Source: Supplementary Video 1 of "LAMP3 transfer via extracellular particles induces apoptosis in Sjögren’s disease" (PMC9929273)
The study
The authors work on Sjögren's disease, an autoimmune disease of the salivary and lacrimal glands. They study LAMP3, a lysosome-associated membrane protein overexpressed in a subset of patients, using A253 cells, a human line of salivary ductal cell origin. They ask how cells overexpressing LAMP3 might affect cells that lack it.

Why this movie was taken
To follow LAMP3 in a living overexpressing cell. The cells are A253 stably overexpressing LAMP3 fused to monomeric GFP (green shows the LAMP3-mGFP protein); there is no other marker. Single panel, live imaging on a Nikon laser-scanning or spinning-disk confocal (which one is not stated) at 37 °C and 5% CO2; cell volumes were acquired over time. The printed clock runs from 0 to about 2 min 45 s over 12 frames, roughly 15 s apart if evenly spaced. The scale bar is unlabelled; the matching still figure uses 5 µm, so it is probably 5 µm. The slanted dark edge in the later frame is probably from image alignment (not stated).

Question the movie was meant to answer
How does LAMP3-mGFP signal in and around the cell behave over a few minutes?

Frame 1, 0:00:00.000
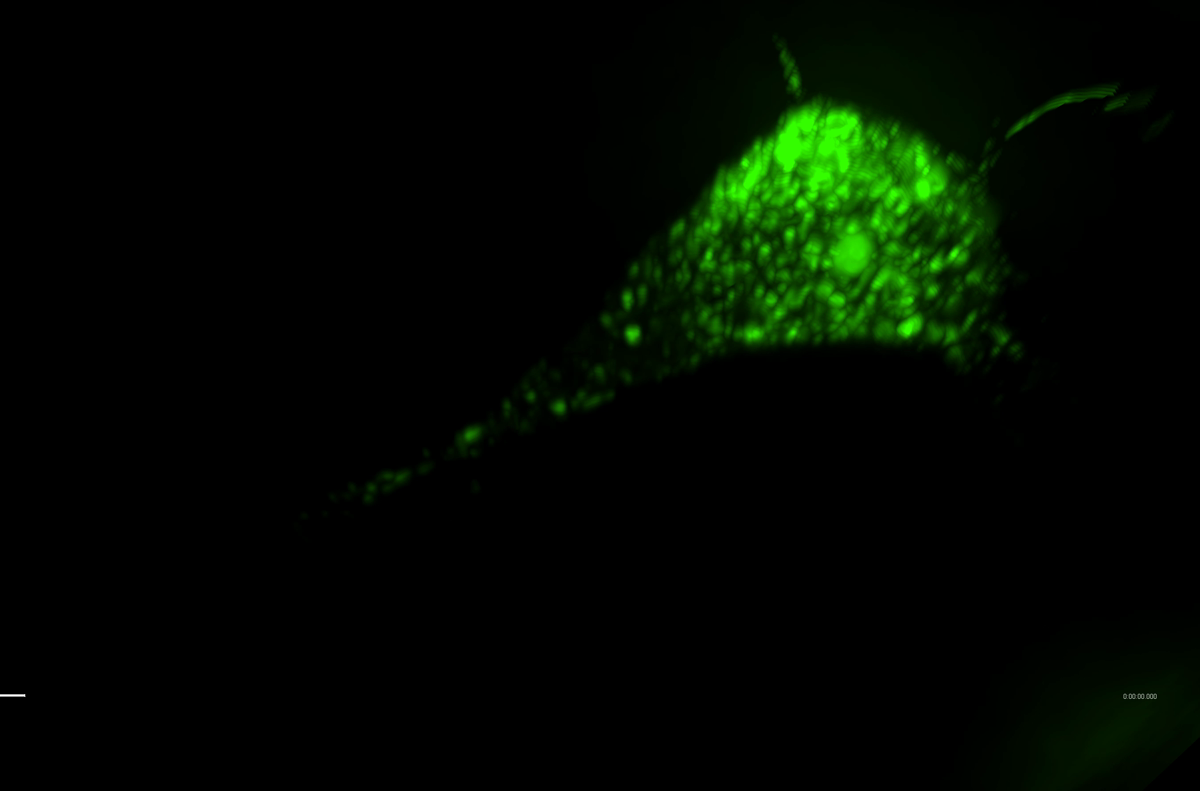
LAMP3 is a single-pass glycoprotein of late endosome and lysosome membranes. It normally travels from the ER through the Golgi to these compartments, which motors carry along microtubules. They fuse with endosomes, autophagosomes and one another, and in other cells some fuse with the plasma membrane, releasing their contents or internal vesicles as exosomes. Such release is one way an overexpressing cell could affect neighbours lacking LAMP3. The movie tests whether LAMP3 compartments move, fuse or leave this ductal-line cell within minutes.

At the start, the cell is heavily loaded with LAMP3-mGFP, held in a dense population of discrete puncta rather than spread evenly, as expected for endolysosomes. They crowd most at one margin, perhaps around the Golgi and microtubule-organizing centre, though cell thickness could contribute. A large round body in their midst is probably a swollen or clustered endolysosome. No nuclear gap is evident, probably because vesicles above and below overlap in a projected volume.

The cell tapers into a long process containing sparser puncta, so LAMP3 compartments reach its periphery. Thin LAMP3-positive strands also extend beyond the opposite margin; these could be filopodia, retraction fibres or material moving during volume acquisition. One frame cannot show whether any has been released.

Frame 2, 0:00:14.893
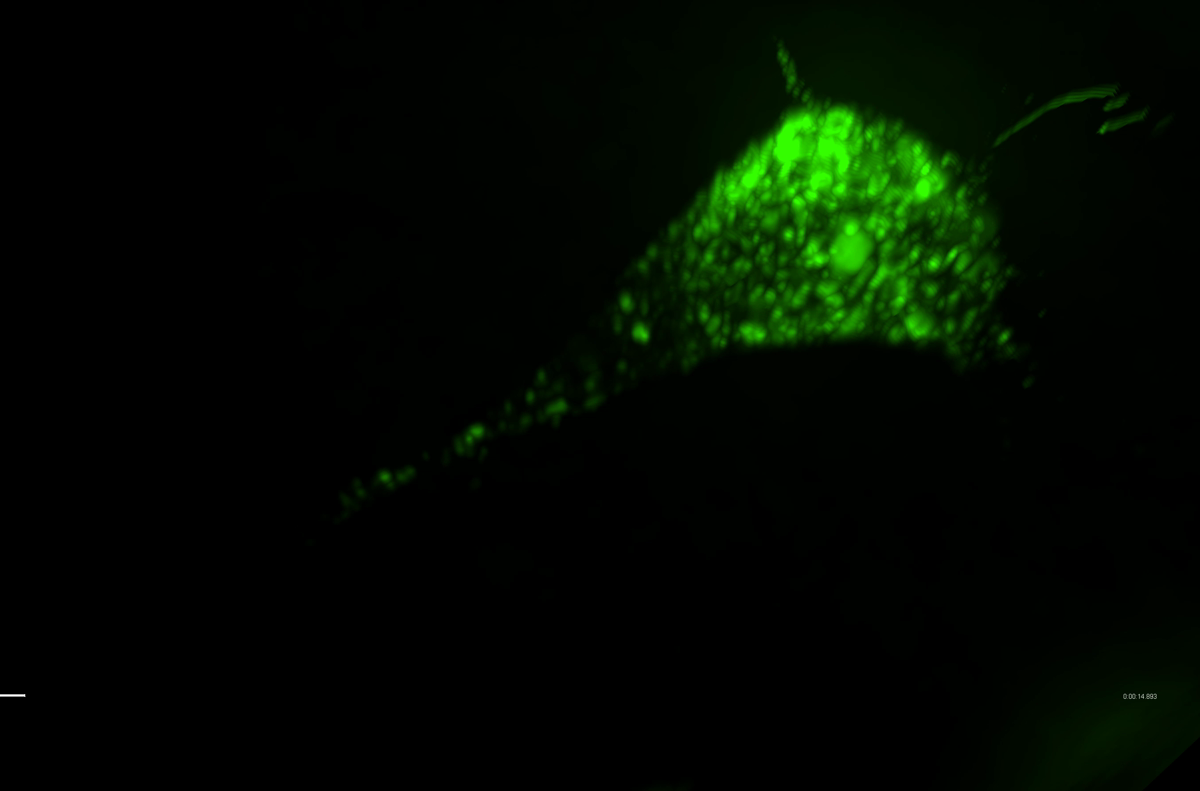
Much of the cell's LAMP3 population holds its place while the rest is reshuffled. Over 15 s the outline, the crowded margin and the large round body stay put, and in the cell interior a little over half of the brighter puncta can be found again almost where they were, far more than chance alignment would give. The others have new positions or are gone, and the arrangement changes most where the process leaves the cell body. Paused or confined compartments mixed with short motor-driven runs along microtubules would do this. In other cells running lysosomes have median speeds of about 0.6 µm/s [PMC3908945], so those that run cannot be followed across this gap and their net direction stays unknown.

A small, bright LAMP3 punctum that touched the large body at the start is still there. It may be docked, a step before fusion or content exchange, or merely overlap the body in depth. In the long process, puncta have also regrouped, showing that the periphery is not a static store.

The curved strand outside the cell persists, with separate pieces now clearer near its far end. Its persistence favours a tethered fibre, perhaps swaying during volume acquisition, over a vesicle drifting away. Release is not yet demonstrated.

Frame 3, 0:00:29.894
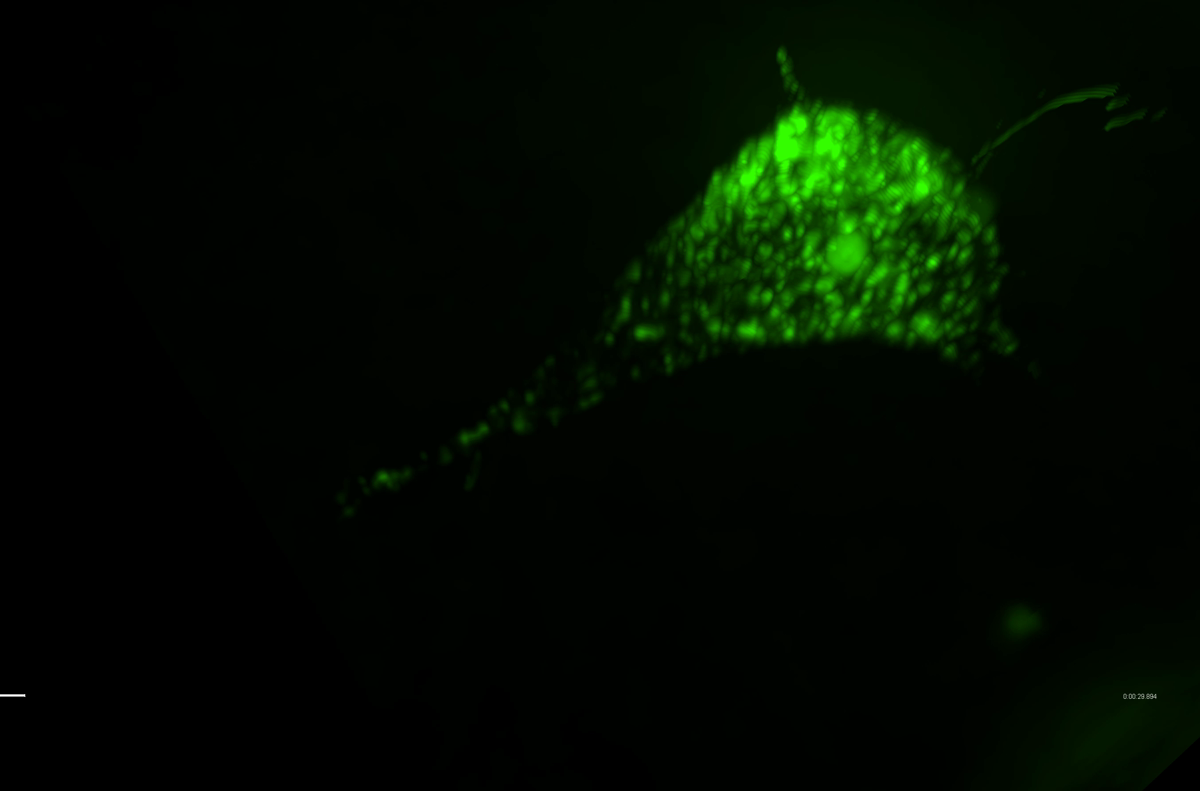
A LAMP3-mGFP-positive body has appeared outside the cell, well beyond its concave edge, where nothing was visible 15 s earlier. Its soft outline suggests that it is out of focus, so its true size is uncertain. It could be a released vesicle or a cell fragment drifting through the medium, but this cell was not seen shedding it. It may equally have come from another cell, such as the probable source of the dim haze nearby.

Material close to the cell behaves differently. A faint punctum that lay just outside the long process at 0:00 and 0:15 is now part of a LAMP3-positive streak reaching back to the process, so it was probably held in a thin side branch rather than released. The curved outer strand now reaches almost to the cell edge, strengthening the case for a tethered fibre too. Below its root, a smooth, faint, rounded LAMP3 body that bulges at the margin has shifted along it by roughly a third to a half of its width; it could be a bleb or a swollen compartment.

Inside, the small punctum remains against the large round body after 30 s. Docking is possible, but two parked compartments overlapping in depth would look the same, and they have not visibly merged. Other puncta continue to rearrange, including where the process leaves the cell body.

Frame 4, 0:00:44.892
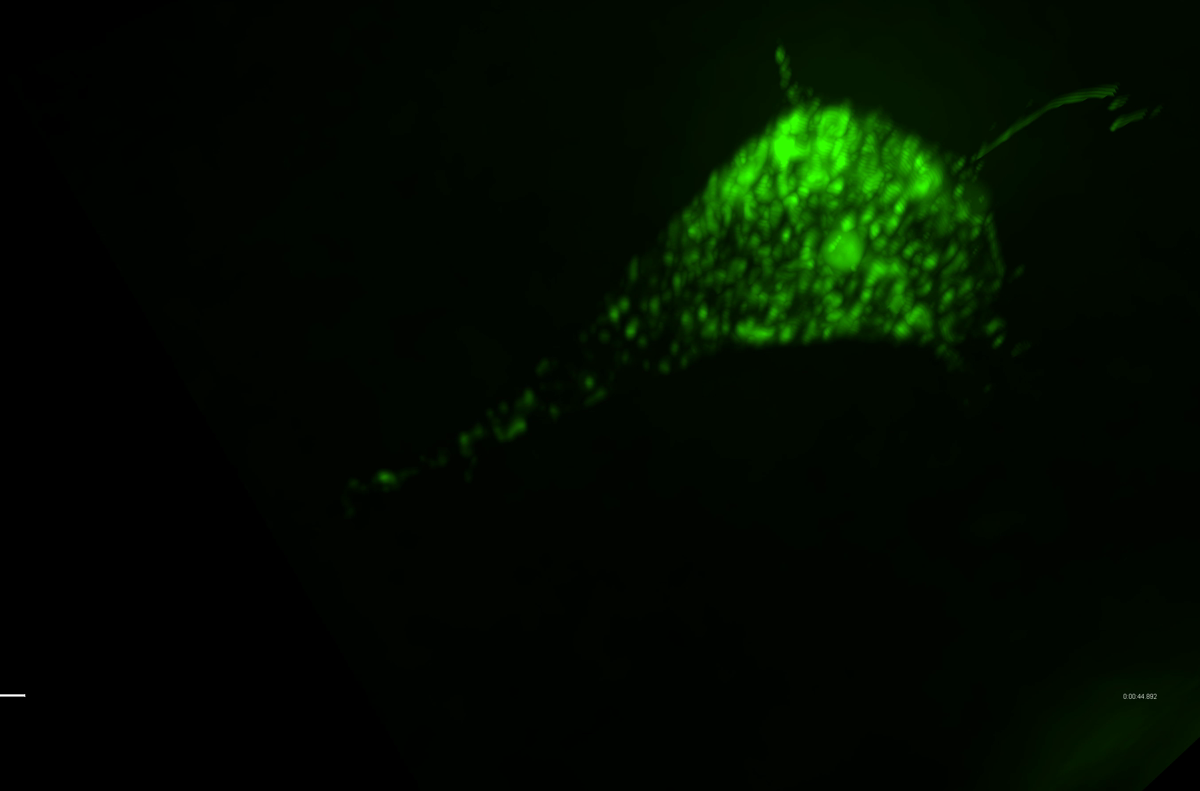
The free LAMP3-mGFP body seen beyond the concave edge is gone after 15 s. It was therefore probably adrift in the medium and left the imaged volume, and its origin remains unknown.

Closer to the cell, LAMP3 material is changing at the margin opposite the long process. A thin strand now runs along this edge, and a few faint puncta lie just outside the nearby corner, some in new positions. They could be vesicles that have left, but compartments inside thin, unlabelled lamella or retraction fibres would look the same, since nothing marks the plasma membrane. The curved outer fibre still reaches the cell edge, with small puncta at its root, further supporting a physical connection.

Inside, traffic continues: the bright compartment at the base of the process, stretched out 15 s ago, is dimmer and compact again near the same place, so its long shape was brief. The small punctum still abuts the large body. A second bright spot, at that body's rim since at least 0:15, is now a short streak across its edge, as a compartment moving during volume acquisition might look. Prolonged contact without visible merging does not suggest completed fusion.

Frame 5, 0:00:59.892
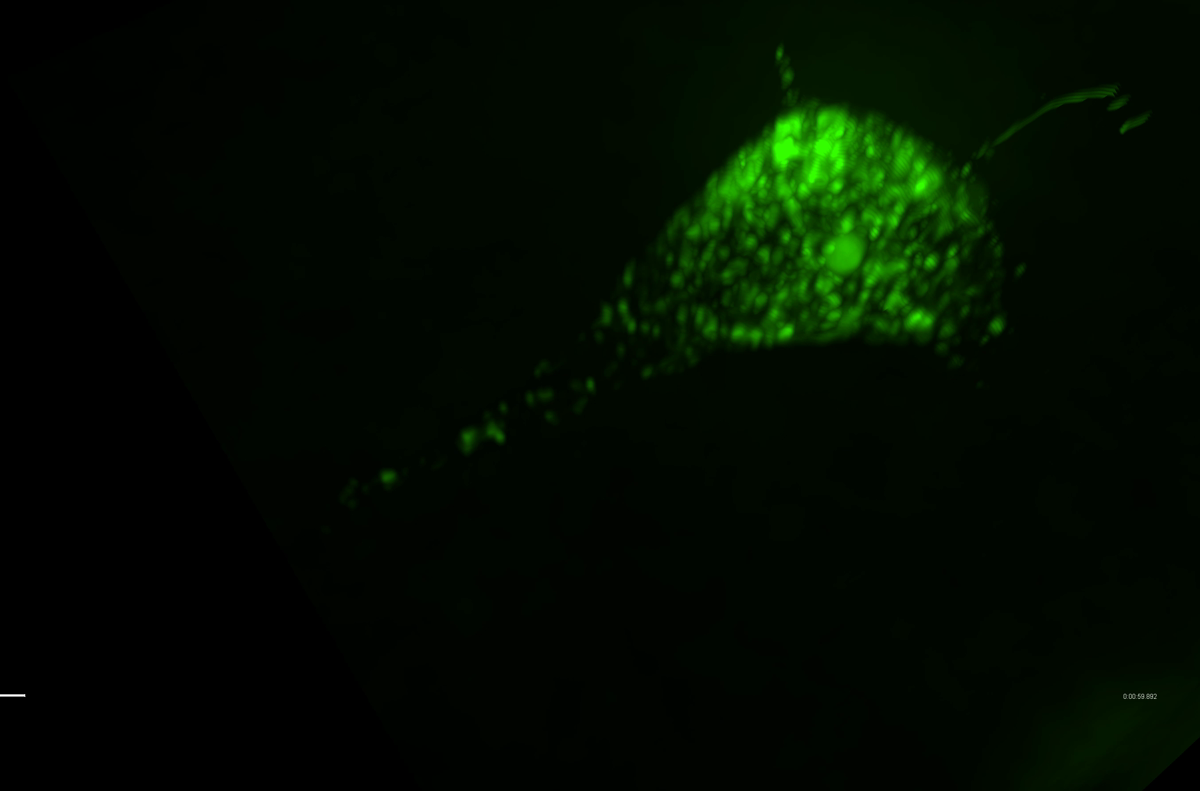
The cell keeps redistributing some of its LAMP3 compartments, with no clear release over these 15 s. The large body now looks like a smooth, evenly filled disc, which favours one swollen endolysosome over the cluster I first allowed for, although in a projected volume a rounded LAMP3-positive body lying above or below the cell would look alike. LAMP3-mGFP across its face could lie on the limiting membrane above and below or on internal membranes. The spot that was drawn out across its edge is compact again at the rim, where it was at 0:30, so it has neither merged nor left. The earlier neighbour still abuts the body.

In the long process, puncta have regrouped into two brighter clumps midway along, while one near the tip has hardly moved. Traffic there is thus uneven, with some compartments probably paused or anchored.

At the margin opposite the process, the thin strand has faded into faint beads. One punctum outside it has stayed put while others nearby have vanished. Staying put fits attachment to a fibre or thin lamella better than free drifting.

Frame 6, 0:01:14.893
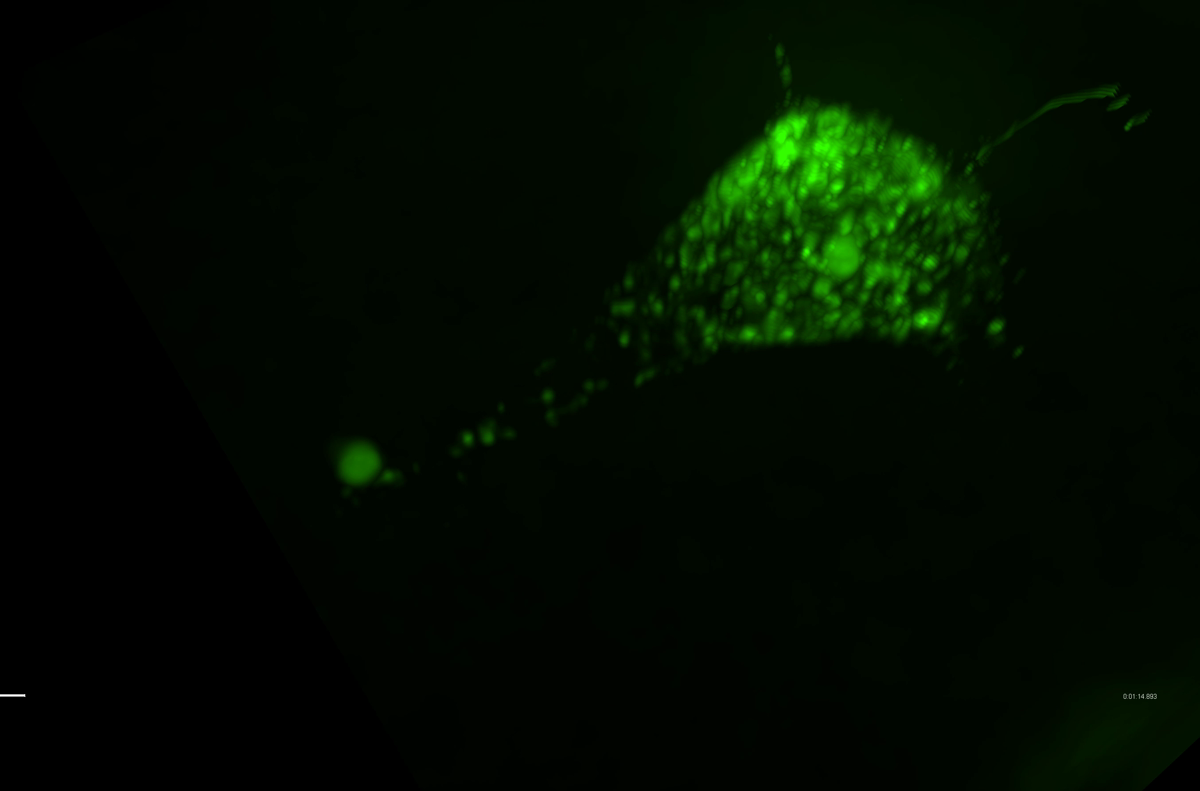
A large, smooth LAMP3-mGFP body has appeared beside the tip of the cell's long process, where only small, faint puncta lay 15 s earlier. It is many times wider than an exosome (typically about 0.1 µm) and slightly larger than the round body still in the main cell, so it is not that body relocated. The tip puncta probably held too little LAMP3 to build it, and the brighter one persists next to it, dimmer and less compact.

Rapid arrival from the medium, perhaps of a shed vesicle or cell fragment from this cell or another, therefore seems likeliest. The earlier free body shows that such material can enter the volume. Sudden swelling or blebbing of the tip remains possible, since no membrane marker shows whether the two are continuous. Whether it stays or drifts off will help separate these.

Mid-process, the two clumps have separated into smaller puncta, so they were temporary gatherings rather than fused compartments.

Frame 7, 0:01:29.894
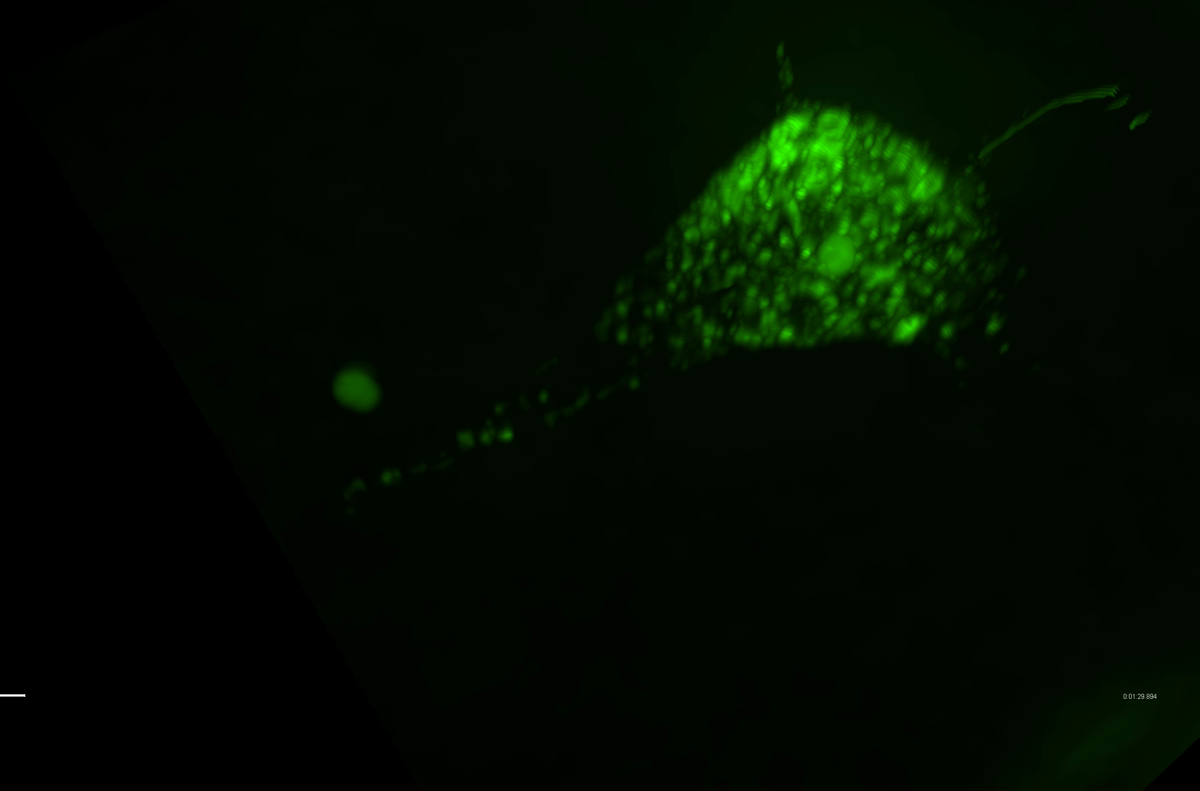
The large LAMP3-mGFP body is not fixed to the process tip. In 15 s it has moved about one and a half of its own diameters to the side, leaving a clear gap, while the tip's puncta stay nearly in place and the process keeps its course. This makes swelling of the tip unlikely and fits a free body carried by the medium. Diffusion alone would probably move something this large less far. It could be a shed vesicle or cell fragment that merely passed the tip. A bleb pinched off since the 1:00 frame is still possible, because no budding neck was seen and an unlabelled tether would be invisible. Its outline is now slightly oval, with the long axis across rather than along its path, so it may be a soft or uneven body rather than a sphere blurred by drift. Its signal has already fallen by about a quarter, far more than the cell's, as if it were leaving focus.

The tip punctum looks compact again, so the passing body left no obvious lasting change there. Mid-process, three bright puncta now sit in a short row, while those at the base have been rearranged, so local traffic continues independently of the drifting body.

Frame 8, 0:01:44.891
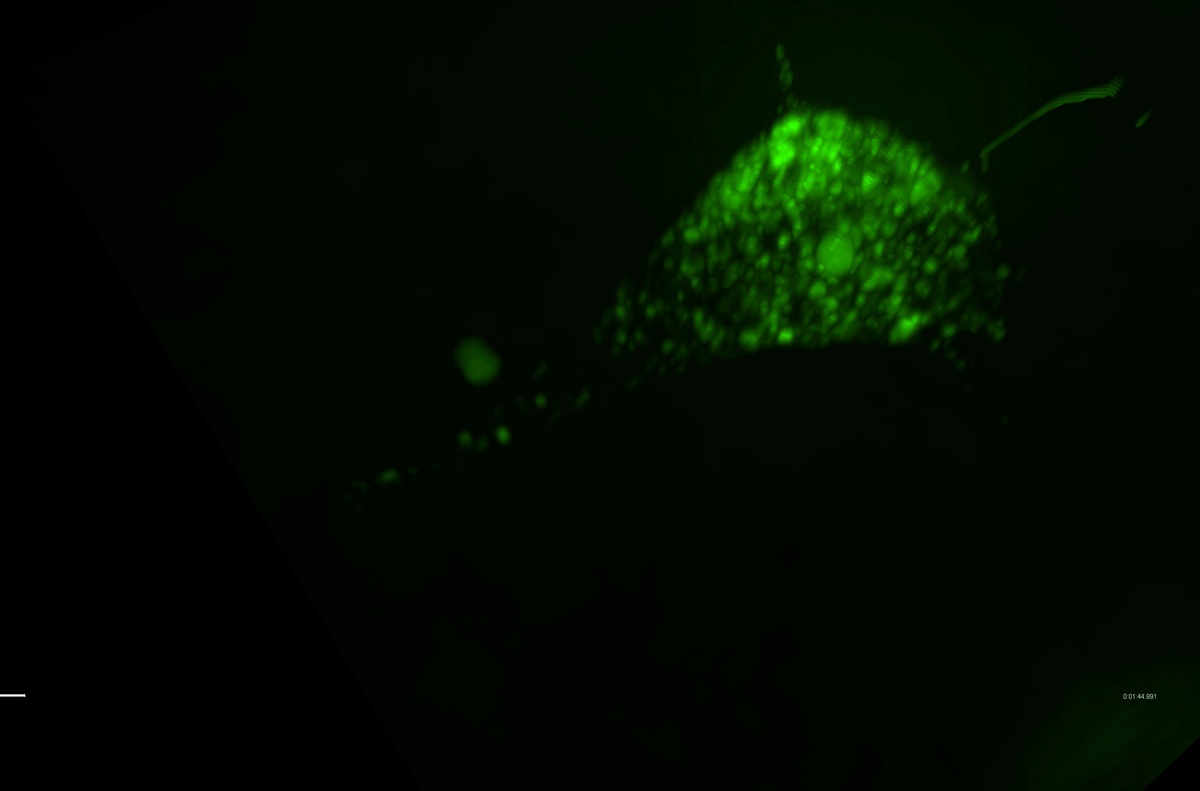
The large LAMP3-mGFP body is still adrift, now travelling toward the cell. In 15 s it has covered nearly three of its own diameters, faster than before, turning from its earlier sideways path to run roughly parallel to the long process. A change of both speed and heading fits shifting flow in the medium. It is less like transport on a cell track, since a gap separates it from the process, though a long unlabelled tether cannot be excluded. Its outline is uneven and elongated across its path rather than along it, so tumbling of an irregular body explains the shape better than drift blur, and it keeps dimming. Its approach need not mean attraction, and no contact or uptake is visible.

Within the process, the outer two puncta of the mid-process row stay put while the middle one has faded, and the bright punctum near the base is no longer distinct. Some LAMP3 compartments therefore seem paused while others move on or leave focus. The large internal body persists. The curved outer fibre has lost a short side piece near its far end, but that piece was small and still present after the free body appeared, so it cannot be the body's source.

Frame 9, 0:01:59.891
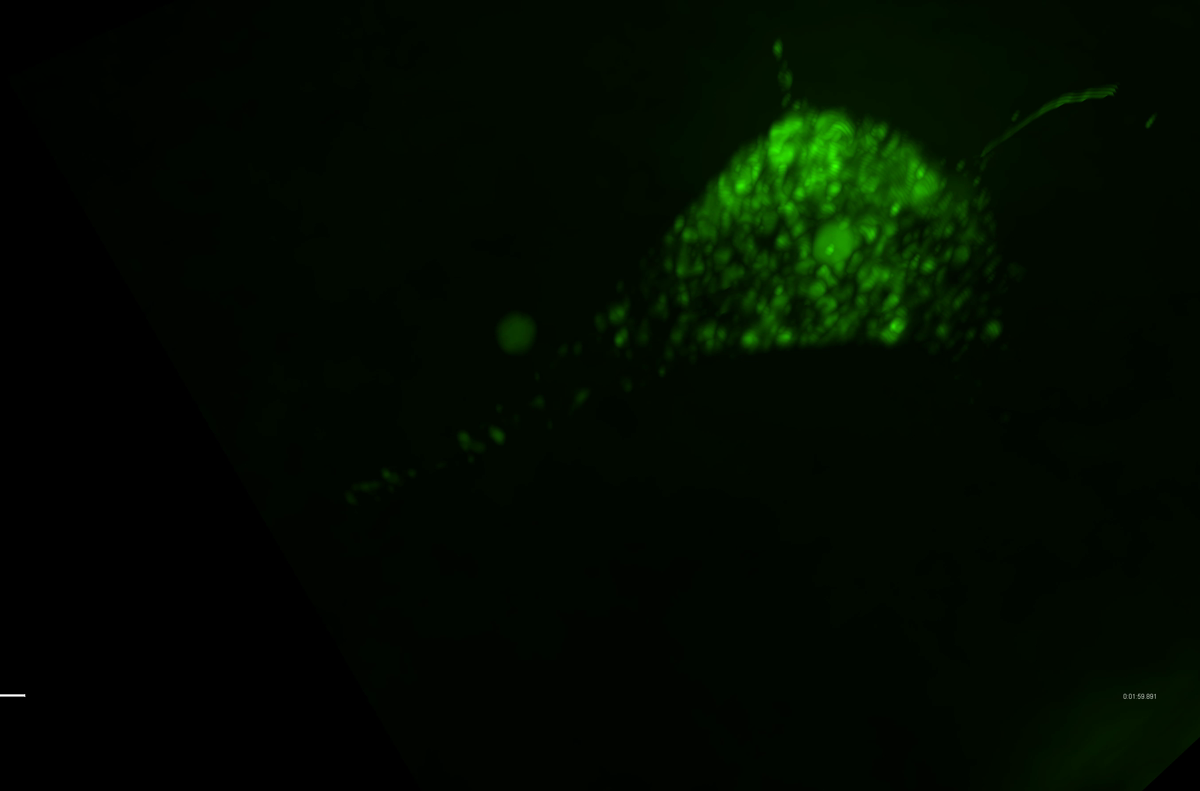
The free LAMP3-mGFP body is still drifting toward the cell but has slowed: it moved a little over one of its own diameters in 15 s, against nearly three before. It is now close to a smooth disc, as a tumbling body seen from another side would be, though drift blur may also have shaped it earlier. A gap still separates it from the LAMP3 puncta at the base of the process, so neither contact nor uptake is shown. Changing speed still fits drift in the medium.

Inside the cell, the large round body has made its first clear move: a jump of about 0.4 of its own diameter toward the crowded margin, with its width unchanged. The two small puncta that had lain at its rim did not go with it, so one of them now sits on its face. Moving past them argues that they overlap it at other depths rather than being firmly docked. A motor pull or a push from the surrounding cytoplasm could have moved it.

Two puncta again stand out at the base of the process, while the outer mid-process pair remains parked. The strand above the crowded margin, which has been breaking into beads since about 0:45, keeps its outermost bead in place, as on a thin fibre; none has clearly left.

